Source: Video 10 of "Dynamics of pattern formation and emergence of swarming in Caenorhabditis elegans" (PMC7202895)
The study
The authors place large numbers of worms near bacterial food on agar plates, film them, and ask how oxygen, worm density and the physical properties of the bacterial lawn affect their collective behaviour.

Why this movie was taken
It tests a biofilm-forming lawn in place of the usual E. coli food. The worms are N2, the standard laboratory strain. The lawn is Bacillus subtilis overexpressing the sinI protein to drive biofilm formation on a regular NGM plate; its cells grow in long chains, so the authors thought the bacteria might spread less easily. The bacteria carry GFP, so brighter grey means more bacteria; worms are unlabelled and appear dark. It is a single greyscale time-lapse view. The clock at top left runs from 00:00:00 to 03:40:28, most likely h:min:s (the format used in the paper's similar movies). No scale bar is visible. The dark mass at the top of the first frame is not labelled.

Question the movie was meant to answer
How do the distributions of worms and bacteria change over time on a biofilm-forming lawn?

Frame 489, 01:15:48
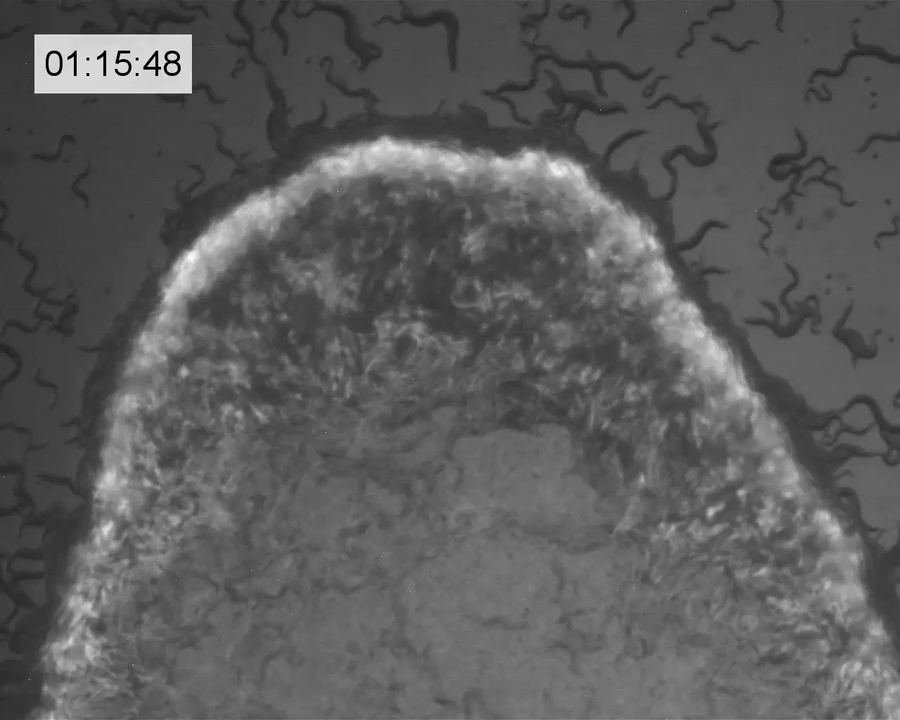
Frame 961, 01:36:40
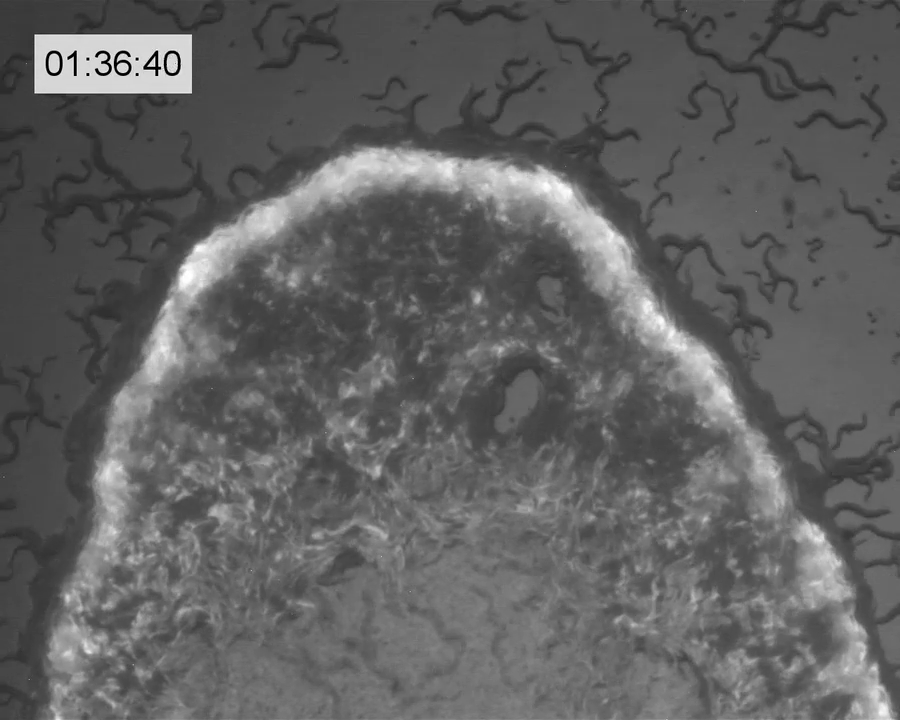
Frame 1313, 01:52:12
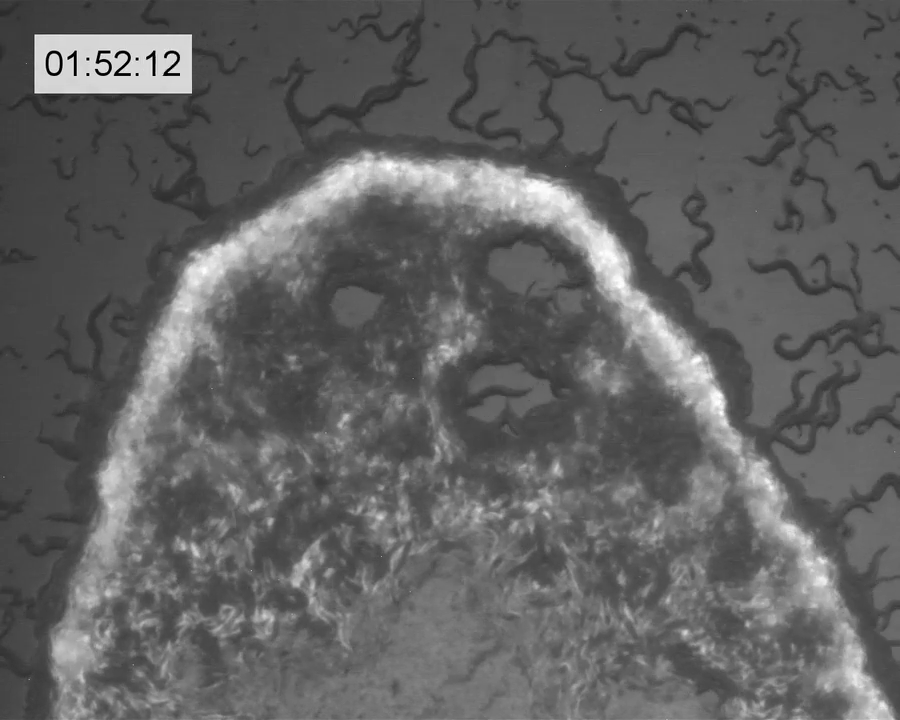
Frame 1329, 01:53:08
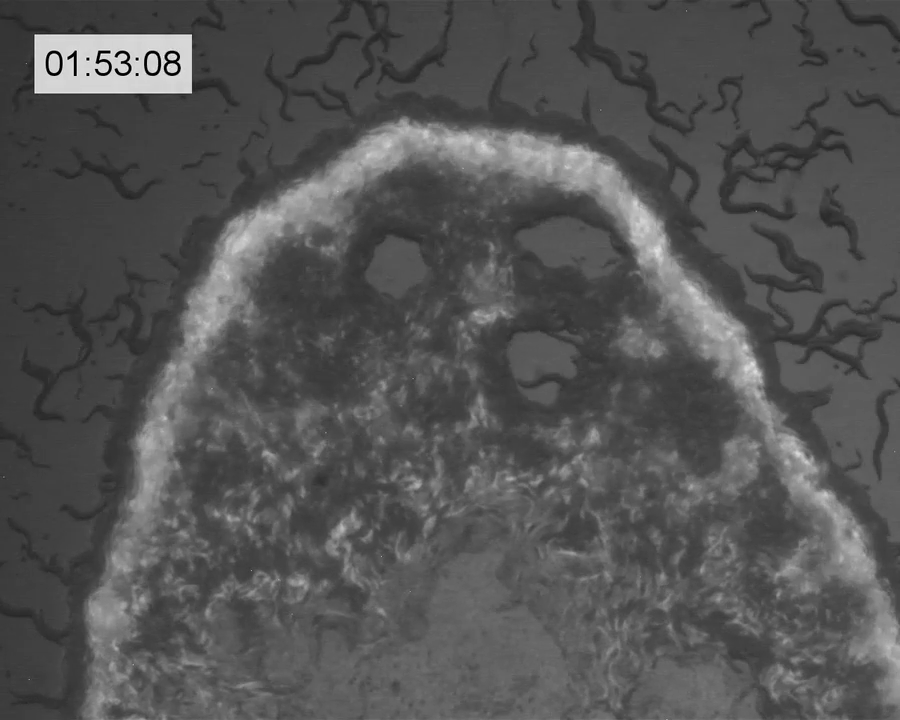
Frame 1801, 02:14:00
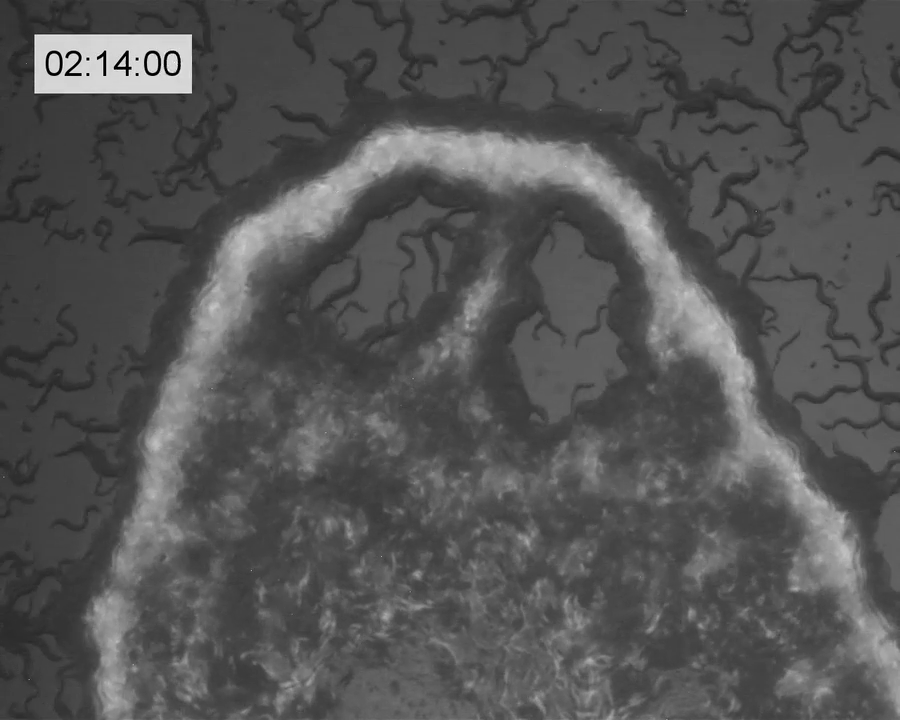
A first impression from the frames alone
The richest remaining food lies beside the densest worms yet hardly shrinks for almost two hours. Frames: from about 01:41 to 03:40 the rim stays bright, even and nearly in place, with a packed worm layer outside it and, later, beside the openings. Over the same period the interior loses most of its GFP. Simple grazing would predict the fastest loss where worms are densest. Inference: gathering from the interior may balance feeding, compressed matrix may resist ingestion, low oxygen may reduce feeding, or better-aerated edge bacteria may regrow or mature more GFP. The rim behaves more like a store at steady state than a leftover edge, but GFP intensity is not a calibrated bacterial count.

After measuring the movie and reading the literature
Food rim among crowded worms outlasts upper lawn
In one film of worms on a biofilm lawn, a bright band of bacteria with packed worms along its margins first brightened and then kept about nine tenths of its signal for nearly two hours, while the upper part of the lawn behind it was almost emptied; why it lasts is not known.

Two tests matter most. To explain the rim, one must know where its bacteria come from and whether worms eat them there; neither flow nor feeding can be measured in this movie. The one mechanism test I could run came out against my first reading. If the shrinking edge swept up the rim, sectors that moved further should brighten more. They did not (24 sectors, rho -0.31, p = 0.14), and swept material covered the gain in only 7 of 24.

What is seen, in one lawn, is this. The image was re-centred and dimmed near 01:52 and refocused near 03:28, so brightness is compared only between those breaks. Before the first break the rim brightens in 21 of 24 sectors and its edge moves inward in all 24. The gain is 18-20% by two measures but 2-8% when counted in a band of set depth from the edge, so its size is uncertain. Afterwards the whole rim falls to 84% raw, or about 90% if the jump at refocus is taken as lost focus, while the upper interior falls to about 13-18%. Linked the same way, 18 of 24 sectors keep at least 80%; three, all at the tip beside the openings, fall below 70%.

The first reader's contrast therefore holds for the rim against the upper interior. It does not hold for the whole lawn: the lower interior gathers into strands with little net change after refocus. Nor is the rim uniform or fixed. The tip thins, and the flanks keep moving inward late.

The cause is open. Gathering by worms of bacteria that spread poorly remains my lead at about 40%: single worms do heap bacteria on E. coli and at a PA14 edge, and the paper blames poor spreading for the holes. Growth at the edge, slower feeding at low oxygen, a tough matrix and optical effects all remain. The untouched edge is only slightly brighter, but no worm-free lawn was followed. In the E. coli movie the band travels and is gone by about two hours; worm number was not matched. Dense worms with dense food is expected, since the paper plots GFP rising with worm density.

Figure 5 pictures the rim without comment, and Figure 1 supplement 2 shows a similar lawn, unlabelled. The source paper is also the nearest known work; only the measured persistence is added. Ding and colleagues report clusters moving on after depletion. Photoconverted bacteria, plate counts and growth-arrested lawns would decide it.

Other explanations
1. Regrowth or GFP maturation at the aerated edge: about 20% (raised, since sweeping fails locally). For: gain in 17 of 24 sectors exceeds swept material; flanks hold or rise. Against: tip rim, equally at the edge, falls; no growth measured. 
2. Low oxygen in the rim core slows feeding: about 15%. For: paper measures very low O2 in swarms. Against: an E. coli swarm is also low in O2 yet its lawn is finished in about 2 h; not measured here. 
3. Tough matrix resists eating: about 10%. For: chaining strain. Against: upper interior of the same lawn is nearly emptied. 
4. Optical (focus, exposure, worm cover hiding GFP): about 15% as the main cause of the rim's apparent build and constancy. For: steps at 1317 and 3466; build gain shrinks to 2-8% by distance band; worm cover uncontrolled. Against: unclipped, and the contrast with the upper interior (0.90 against 0.13) is far larger than either step. 
5. Edge already thick before worms: not the sole cause. The unvisited edge is only weakly brighter (136 against about 124), but no worm-free lawn was filmed over the same hours, so this is untested over time.

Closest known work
Nearest: PMC7202895 (source, opened). Same: this rim pictured; worms concentrate bacteria; poor spreading of chained bacteria proposed to explain holes; on E. coli a band is fed by diffusion and consumed as it moves. Left as new: only the measured persistence of the rim, in one lawn. PMC6522220 (Ding 2019, passages opened): local depletion moves npr-1 clusters on; N2 move outwards without swarming; no persistent food rim in the passages read. PMC6533293 (Yaman 2019, passages opened): edge instabilities of chaining B. subtilis without worms, micrometre scale. PMC5290332 (abstract opening only): B. subtilis biofilm and worm lifespan. Seven searches found no paper measuring a persistent grazer-made food rim; the search covers open titles and abstracts only.

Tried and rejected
Sweeping as a sufficient cause of the early gain: failed by sector. Whole-image brightness across steps: invalid. A distance mask unstable before frame 1345 and including bare agar: early ratios discarded. One gain factor across 1317: zones step by 0.43-0.75, so not used. Dark-band width: noisy. Texture correlation: cannot separate worms from bacteria.

